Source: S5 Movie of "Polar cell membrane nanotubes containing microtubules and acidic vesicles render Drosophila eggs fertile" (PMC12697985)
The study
The authors use fly genetics, drugs and live imaging of Drosophila egg chambers to study the polar cells, a pair of specialised follicle cells at the centre of the border cell cluster, and their part in making the micropyle, the sperm entry channel of the eggshell.

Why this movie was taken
It is part of a set testing whether the actin cytoskeleton matters for polar cell shape in late oogenesis. Rac GTPases regulate actin; here Rac2 is knocked down by RNAi in the polar cells only (upd-Gal4; UAS GFP; UAS rac2 RNAi). Controls without the RNAi were filmed separately. One cultured stage 12 egg chamber is shown in a single panel. Green is GFP, expressed specifically in the polar cells; grey is a transmitted-light view (probably DIC). Stated total duration 2 h, 26 frames, played at 5 frames per second; the methods give 2 min between frames, which does not match 26 frames in 2 h, so the interval is uncertain. No clock is printed. Scale bar 20 µm.

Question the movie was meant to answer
What happens to the shape of polar cells with reduced Rac2 over the recording, including the length of any protrusion?

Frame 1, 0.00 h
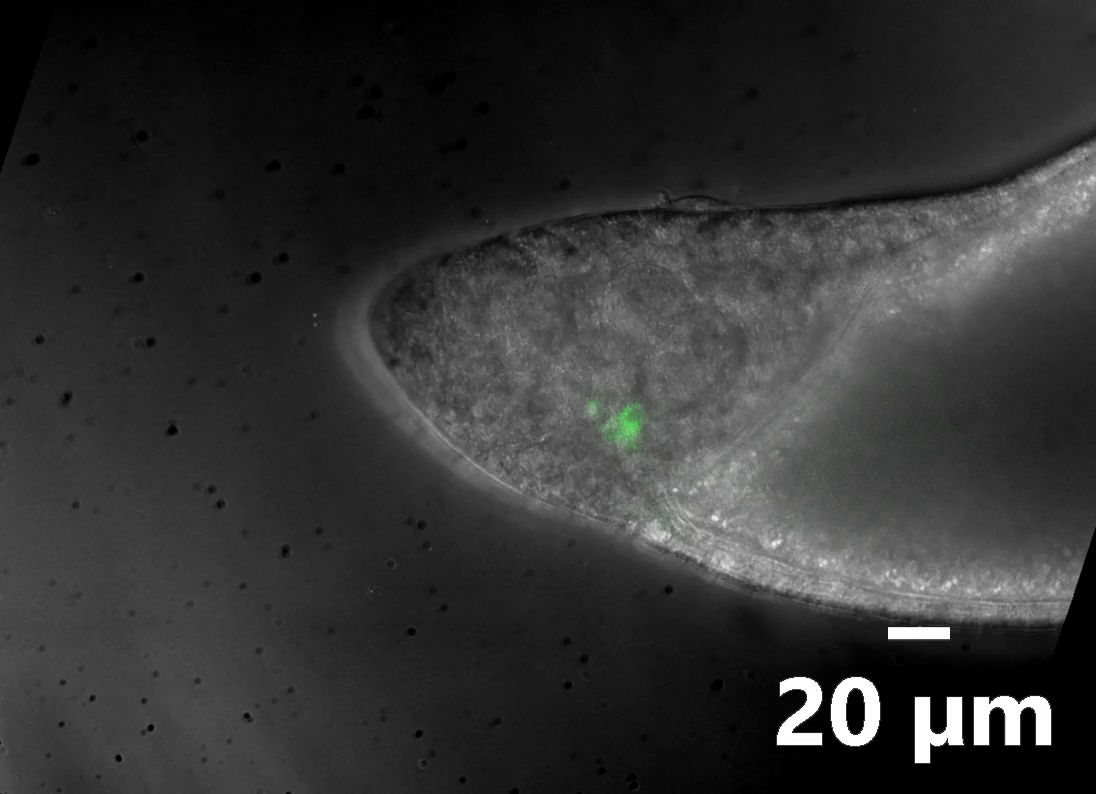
This is the anterior end of a Drosophila egg chamber, where nurse cells adjoin the yolk-filled, optically dense oocyte within a follicular epithelium. In normal oogenesis, border cells carry two polar cells to the oocyte by stage 10, and with the centripetal cells the cluster goes on to form the micropyle (PMC8495938). The polar cells are thought to send a process through this forming structure, which keeps a channel open for sperm. Actin often shapes such processes, so knocking down Rac2, an actin-regulating GTPase, only in the polar cells asks whether they need it themselves to extend or hold their shape. The epithelium outside the pair keeps its Rac2.

The nurse-cell compartment is still about 105 µm deep, and an oblique boundary separates it from the oocyte. In other work, dumping is largely finished by stage 12 (PMC8228772), so this chamber is probably early in that stage. The GFP-expressing polar cells form a compact, irregular body roughly 12 µm across, some 20-25 µm anterior to that boundary. A small separate GFP spot lies about 12 µm away on the side away from the oocyte, perhaps a fragment or part of a cell out of focus. No distinct process is evident. Faint signal at the oocyte corner lies on layered material there and does not join the pair. One frame cannot tell whether a process has yet to form or lies out of focus.

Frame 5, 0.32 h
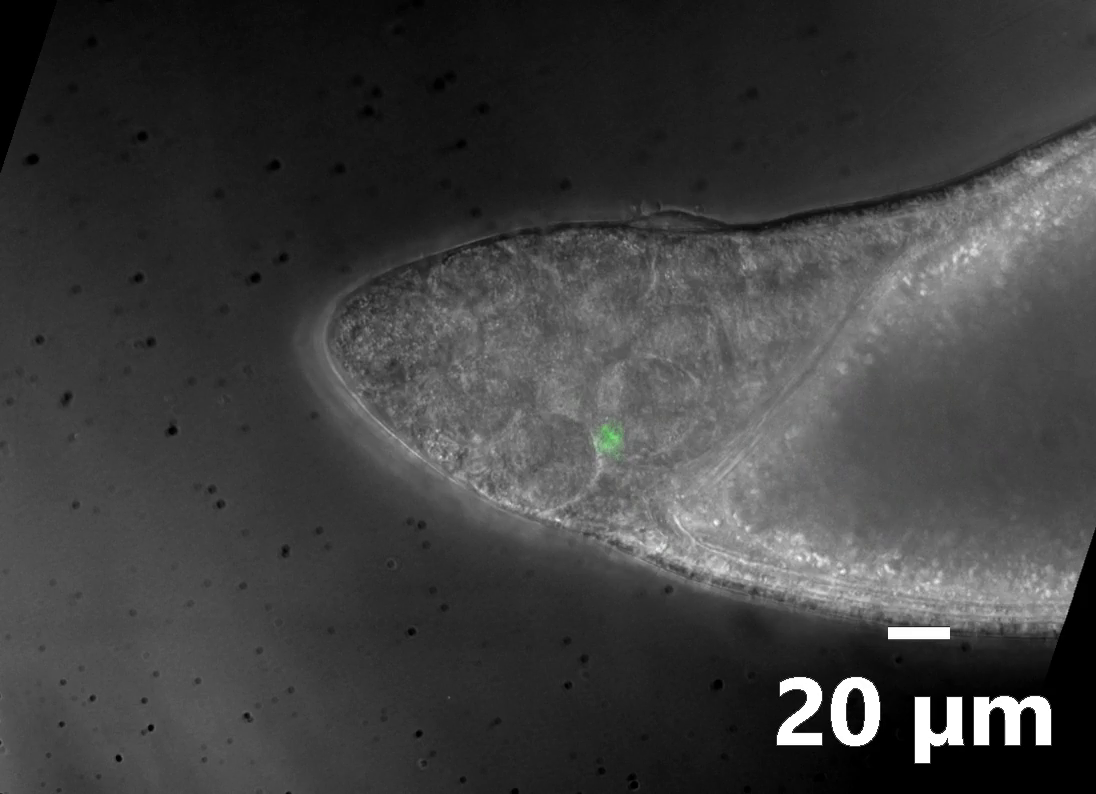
The Rac2-depleted polar cells stay compact and have not yet sent out a distinct process; they show only a blunt point of 1-2 µm on the side facing the oocyte from 0.08 h. Such a point could be the first stage of a process or just a corner of the cell. Absence of a long process is not by itself a Rac2 defect at this stage: the filmed control without the RNAi also starts as a compact pair with no clear process. The main GFP body becomes smoother and narrows from about 12 to 9 µm. The small anterior GFP spot sits on a thin border line leading to the pair, then almost disappears at 0.32 h, so it may be a fragment, a retracting part or a bit of cell leaving focus.

Sharper nurse-cell borders and an advancing chamber tip suggest that the chamber has shifted or tilted in focus, so the narrowing is not firm evidence of contraction. These borders outline large nurse cells, and the polar cells lie where such borders meet. The pair moves about 7 µm and stays 20-25 µm from the oocyte. The control pair starts at a similar distance, so this gap does not by itself mean incomplete border cell migration. The layered material at the oocyte corner bends outward by 0.24 h, perhaps early micropyle shell.

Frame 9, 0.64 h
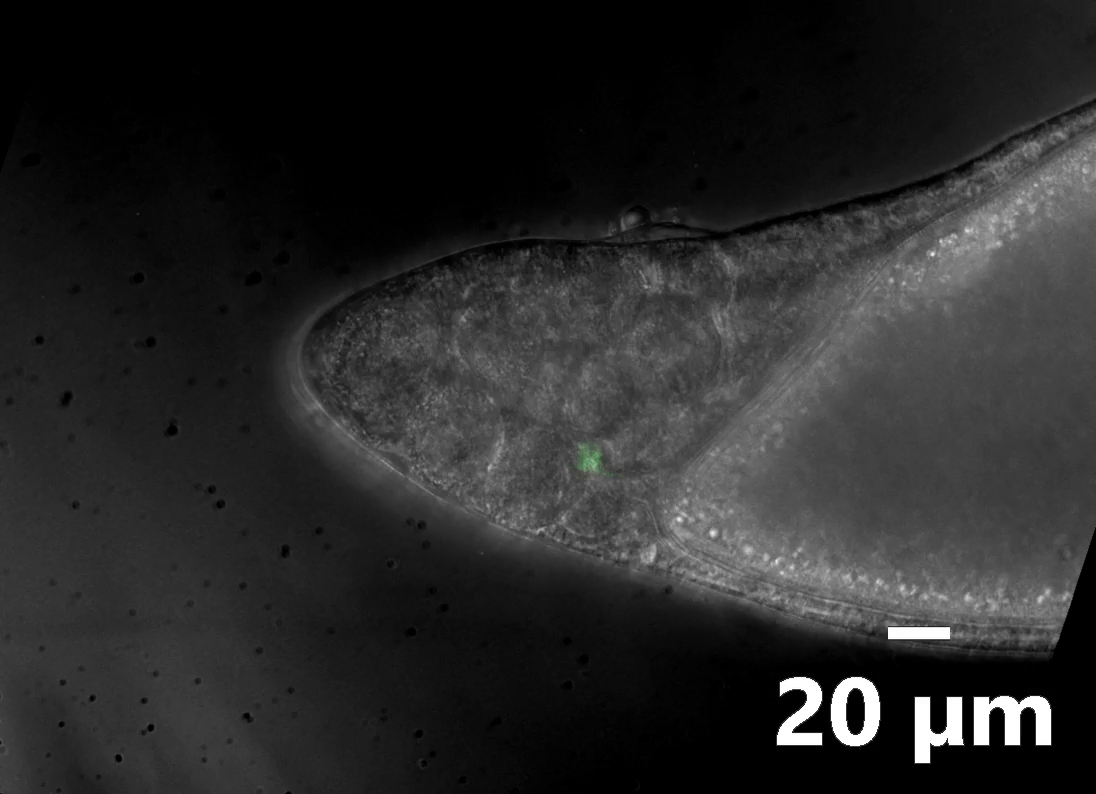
The Rac2-depleted polar cells now show a thin GFP-filled process pointing toward the oocyte. A stub about 2 µm long is visible at the oocyte-side corner by 0.48 h. At 0.56 h a slender process reaches about 5 µm beyond the body, and at 0.64 h it is still there, dimmer and about 4 µm long. Reduced Rac2 therefore does not leave these cells without an extension, perhaps because some Rac2 or another Rac GTPase remains or because the process needs little Rac activity. Focus changes between frames, so the exact moment of outgrowth is uncertain, but the process grows out from the corner that already carried a blunt point. The body stays about 9 µm across, with short changing points elsewhere that could be weak protrusions or corners moulded by surrounding cells. Bleaching or focus could account for its dimming.

The pair shifts about 9 µm with the chamber and stays some 20-25 µm from the oocyte boundary, so this is probably carriage by the tissue. A thin unlabelled line continues from the process base toward the oocyte, and beside it the layered material at the oocyte corner bends outward toward the polar cells from 0.40 h. Together they could be the two sides of an early micropyle forming around the path of the process. The small anterior spot is faintly visible again at 0.40 and 0.56 h and lags behind the pair, so it had not been wholly lost.

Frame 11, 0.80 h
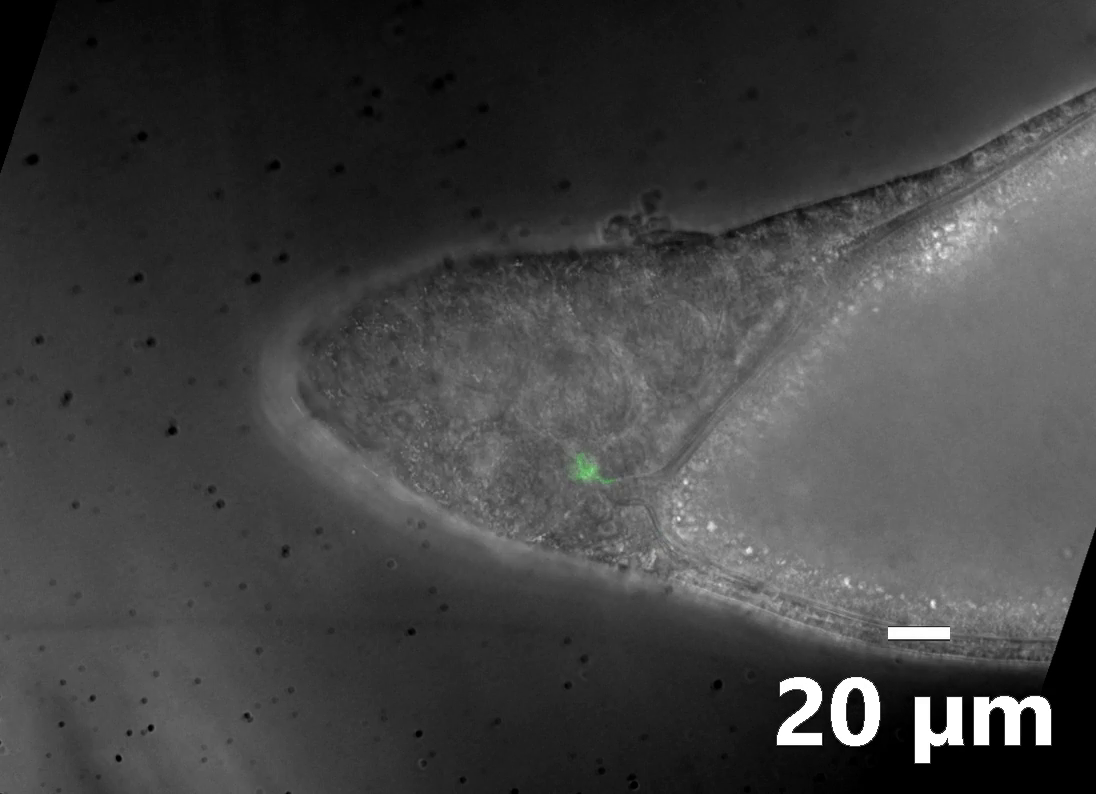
The Rac2-depleted polar cells keep the thin process that appeared at 0.56 h, and it becomes clearer: about 3.6 µm long at 0.72 h and 5 µm at 0.80 h, beyond a body still roughly 9 µm across. Its length is thus back to the 0.56 h value, so this is persistence rather than clear growth. The GFP brightens as the chamber tip blurs and the oocyte border sharpens, which suggests that refocusing brings more of the process into view. The cells therefore hold the process steadily enough for it to be found again, in the same place and with the same direction.

The process lies along the near end of the thin line to the oocyte corner, which weakens the reading of that line as just a cell border. Beside it, the outward-bent layer is now sharp, and the two converge toward the process like the walls of a cone. In a filmed control without the RNAi, a similar pair of lines flanks the polar cell process, so this is probably the forming micropyle. About 15 µm without detectable GFP remains between the process tip and the oocyte; the process may be absent there or too thin to detect. The pair moves less than 4 µm, so it has not migrated closer to the oocyte.

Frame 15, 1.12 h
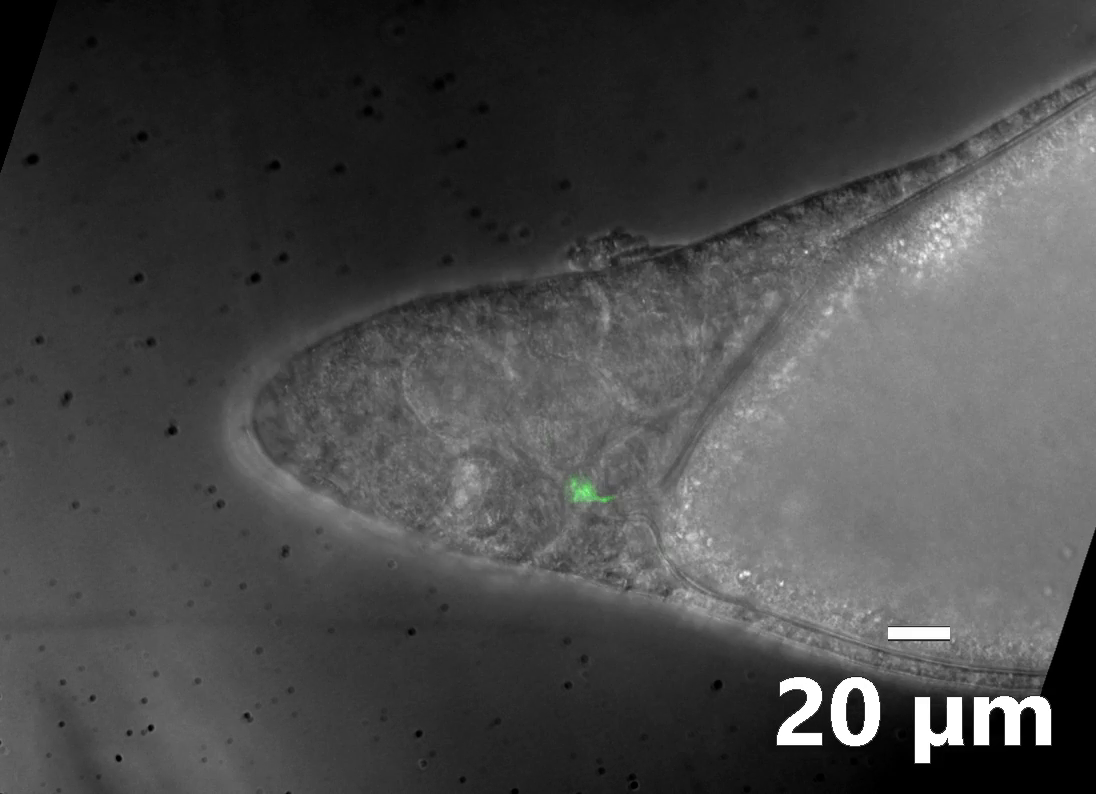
The Rac2-depleted polar cells keep their short process almost unchanged. The GFP-filled extension still points toward the oocyte corner and measures about 5.5-6 µm from 0.88 to 1.04 h and about 5 µm at 1.12 h, beyond a body usually 8-9 µm across. At 0.96 h the body looks smaller and dimmer, but the process is not shorter, so there is no retraction to explain. Persistence through changes in brightness makes it a real, fairly stable part of the cells, probably held by remaining Rac activity or by a cytoskeleton less dependent on Rac2.

About 15 µm without detectable GFP still separates its tip from the oocyte corner. The pair shifts about 7 µm along with that corner while the chamber tip moves and nurse-cell outlines sharpen, so tissue movement and refocusing explain this better than migration. The unlabelled line ahead of the process is hard to trace by 1.12 h, but the outward-bent layer beside it remains, so the loss is probably one of focus.

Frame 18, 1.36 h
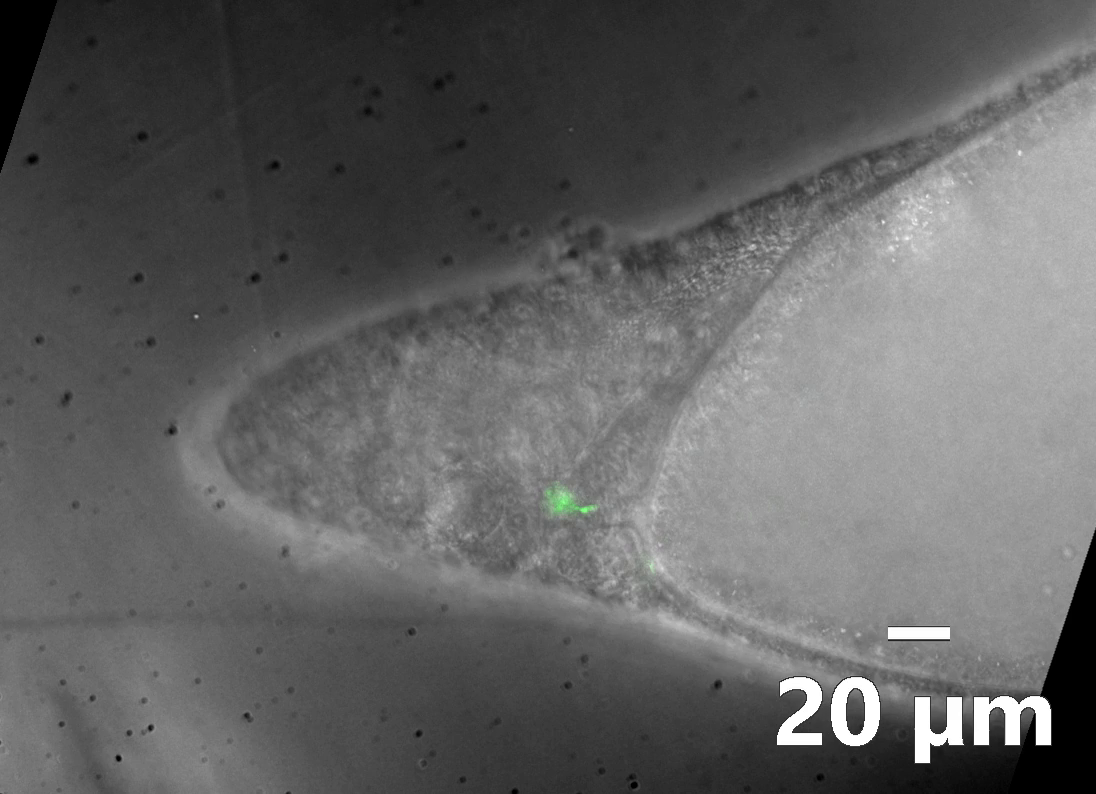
The Rac2-depleted polar cells hold their process, now about 5.5 µm at 1.20-1.28 h and about 6 µm at 1.36 h, beyond a body roughly 9 µm across. The process looks brighter while the body's spikes soften at 1.36 h. Nurse-cell outlines blur too, so refocusing could explain a gain this small. The tip stays some 15 µm from the oocyte corner, and the pair's 8 µm shift largely follows the tissue.

The unlabelled line is clear again by 1.20 h and at 1.28 h runs from the process tip to the oocyte corner. Just beside it, the outward-bent layer at the oocyte still leans toward the polar cells, and the rounded tissue beneath it is probably follicular. The same arrangement surrounds the process in a filmed control, where line and layer enclose a narrow space between polar cells and oocyte. This favours an early micropyle over a plain cell border, with the visible process occupying its outer part. The layer changes little here, so secretion of shell cannot be judged from it. A faint spot on this layer at 1.36 h is detached from the pair and may be eggshell autofluorescence.

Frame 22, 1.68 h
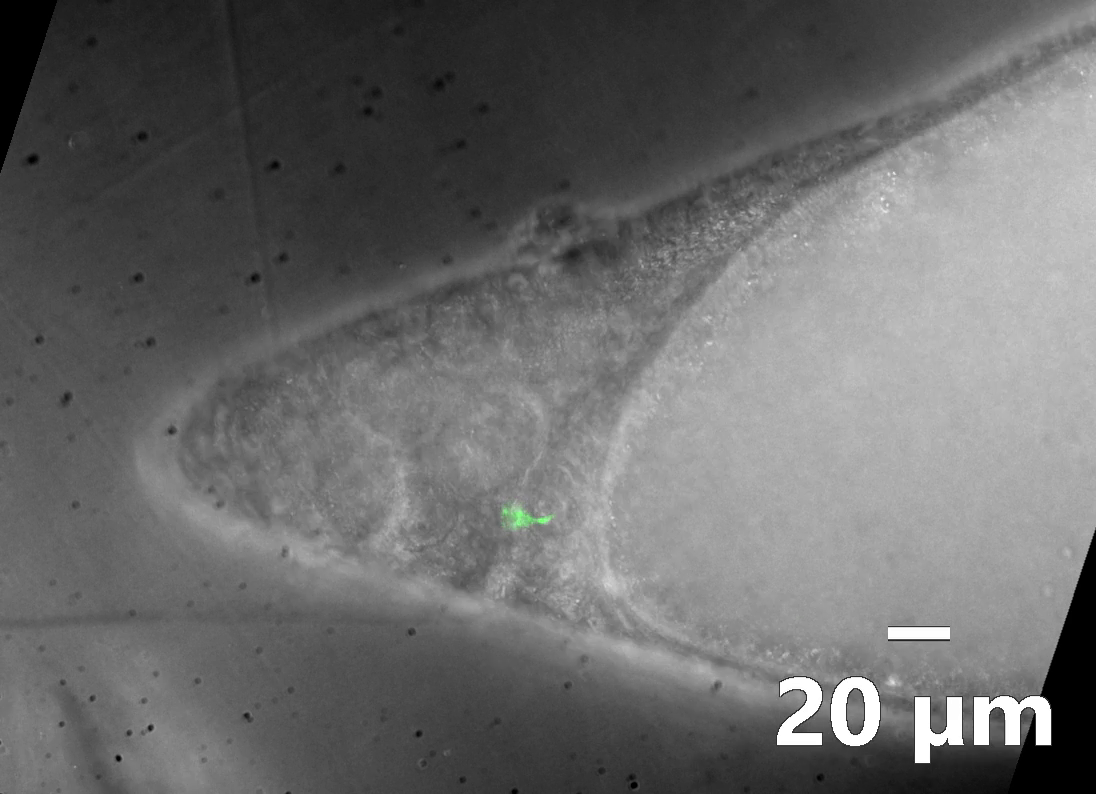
The Rac2-depleted polar cells keep a process that is now slightly longer, about 6.5-7 µm from 1.44 to 1.68 h against 5.5-6 µm in the previous interval. The process and body dim at 1.44 h and recover by 1.52 h without the process shortening, so brightness alone does not set the measured length, and slow elongation is plausible. At 1.60 h a very faint, thin GFP streak lies some 9-12 µm ahead of the tip, in line with the process and close to the oocyte. Seen once, it could be noise or a thin distal part of the process that is usually too dim to detect. The body tapers more into the process base, perhaps through modest cortical remodelling, though refocusing could also explain this.

Polar cells and chamber tip move together, stepping back about 6 µm at 1.52 h and then forward again, for a net 15 µm. The tissue therefore carries the pair, and the gap from the bright tip to the oocyte stays near 16 µm. An oblique border and a rounded nurse-cell outline both lead to the pair, placing it at the nurse-cell face of a tissue wedge that is probably centripetal follicle cells. The gap may thus be follicular tissue that the bright process only partly crosses. The outward-bent layer blurs after 1.52 h as focus changes, so shell growth cannot be judged. The detached spot vanishes by 1.44 h, giving no support for a polar cell extension there.

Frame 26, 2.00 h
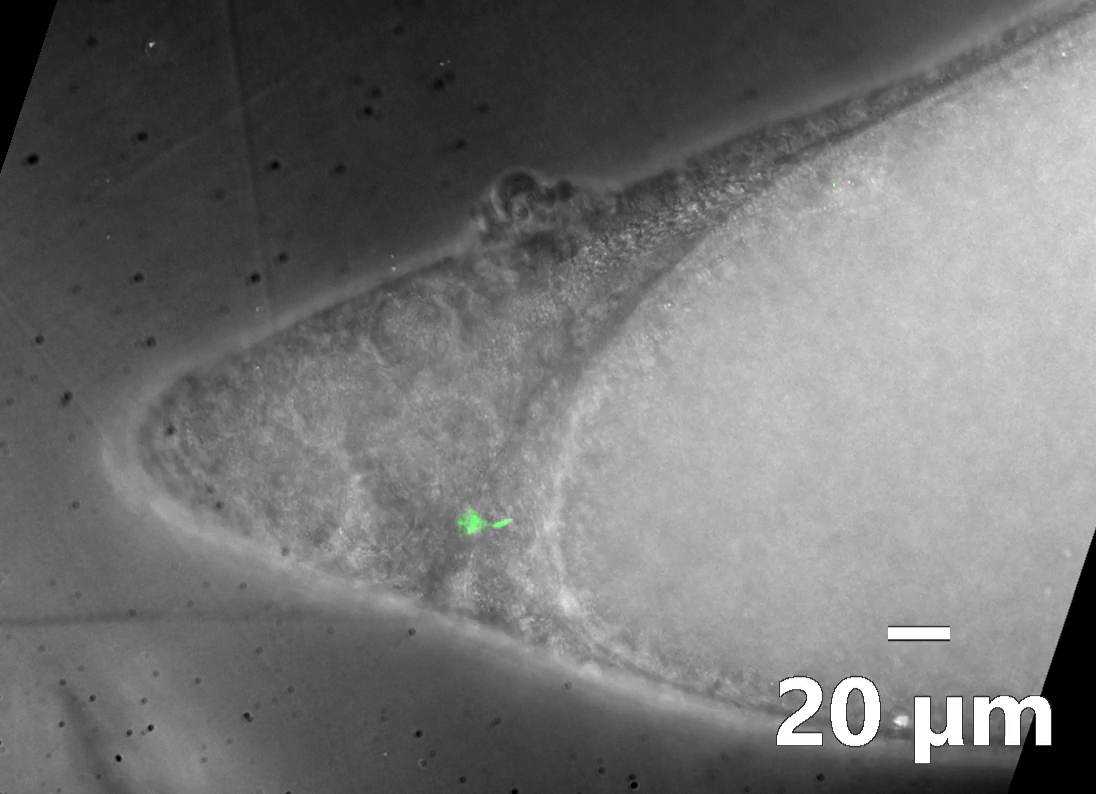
The Rac2-depleted polar cells finish the movie with a process that is longer than before and shows no sign of collapse. It measures about 7.5-8 µm at 1.76-1.84 h and 8-8.5 µm by 1.92-2.00 h, against about 6.5-7 µm earlier. The gain holds in the dim frame at 1.92 h as well as the brighter ones, so slow elongation is more likely than refocusing alone. The distal part is a distinct rod, joined to the body by a thin, dim neck that probably holds little GFP-filled cytoplasm or dips out of focus. A narrow base followed by a wider segment is also seen in a filmed control, so the neck is not a clear sign of damage. The body rounds up again, so the taper was not lasting remodelling.

About 14 µm separates the rod's tip from the oocyte, but at 1.84 h a faint, thin GFP streak appears in line with the rod and spans some 7-13 µm ahead of it, almost to the oocyte border. It lies where the fainter streak at 1.60 h did, so the polar cells probably continue as a much thinner, dimmer strand through the forming micropyle. The 15 µm shift of the pair matches that of the oocyte boundary, so the tissue carries it. A bleb on the chamber surface, present as a small blister from the start, enlarges and may come from a stressed or dying cell.

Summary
At the front of the egg chamber, polar cells normally extend a process through the forming micropyle, probably keeping the sperm channel open while neighbouring follicle cells build eggshell around it. Here the polar cells have reduced Rac2. They begin as a compact GFP-filled pair about 12 µm across with no distinct process (0.00 h), and show only a blunt oocyte-side point until about 0.40 h. From that corner a stub emerges by 0.48 h and a thin process about 5 µm long is visible at 0.56 h. It then persists and slowly lengthens: about 5-6 µm at 0.80-1.36 h, 6.5-7 µm at 1.44-1.68 h and 8-8.5 µm at 1.92-2.00 h, when a dim neck joins a brighter distal rod to the body. The rise is steady and is not explained by brightness, although refocusing may add to it. The body stays about 7-10 µm wide after the first frames. The pair moves mainly with the tissue, and about 14 µm separates the bright tip from the oocyte, with faint GFP in this gap at 1.60 and 1.84 h. If frames were really 2 min apart, the movie spans only about 50 min.

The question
Largely answered for this chamber. Polar cells with reduced Rac2 still form a process toward the oocyte, extend it to about 8.5 µm and keep it to the end. The frames at 0.56, 1.12, 1.68 and 2.00 h show this best. A control chamber without the RNAi, measured the same way, goes from no clear process to about 9.7 µm, and a second control, which starts with a process of about 5 µm, ends near 12.6 µm. A chamber expressing dominant-negative Rac1 ends near 9 µm. In both controls, too, the bright tip stops about 13 µm from the oocyte. Nothing here therefore indicates that Rac2 loss blocks extension, and any modest shortening cannot be separated from differences in age between single chambers. The knockdown's strength is not shown, so remaining Rac2 or other Rac GTPases could still contribute. The first frames cannot exclude a process out of focus.

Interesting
1. A faint GFP streak lies ahead of the process, in line with it, at 1.60 and 1.84 h, and at 1.84 h almost reaches the oocyte border. The polar cells may reach farther than their bright rod shows, as a strand too thin to detect in most frames. Confidence is moderate: it is weak and brief, but recurs in the same place. A membrane-bound GFP and Z-stacks would test this.

2. An unlabelled line and an outward-bent layer converge on the process from 0.40 h and persist until focus changes after 1.52 h. A similar pair flanks the process in a control, so the micropyle probably begins its normal shape around polar cells with reduced Rac2. Vitelline membrane and follicle cell markers, followed by scanning electron microscopy and fertility of laid eggs, would show whether the channel is open.

3. The nurse-cell compartment stays large in outline while the oocyte front becomes rounder. The control does the same, with a compartment that lengthens and an outline that does not shrink, so this gives no sign of stalled nurse-cell removal caused by the knockdown. The enlarging surface bleb is not seen in that control and may be local damage. A cell-death dye in matched chambers would separate these.

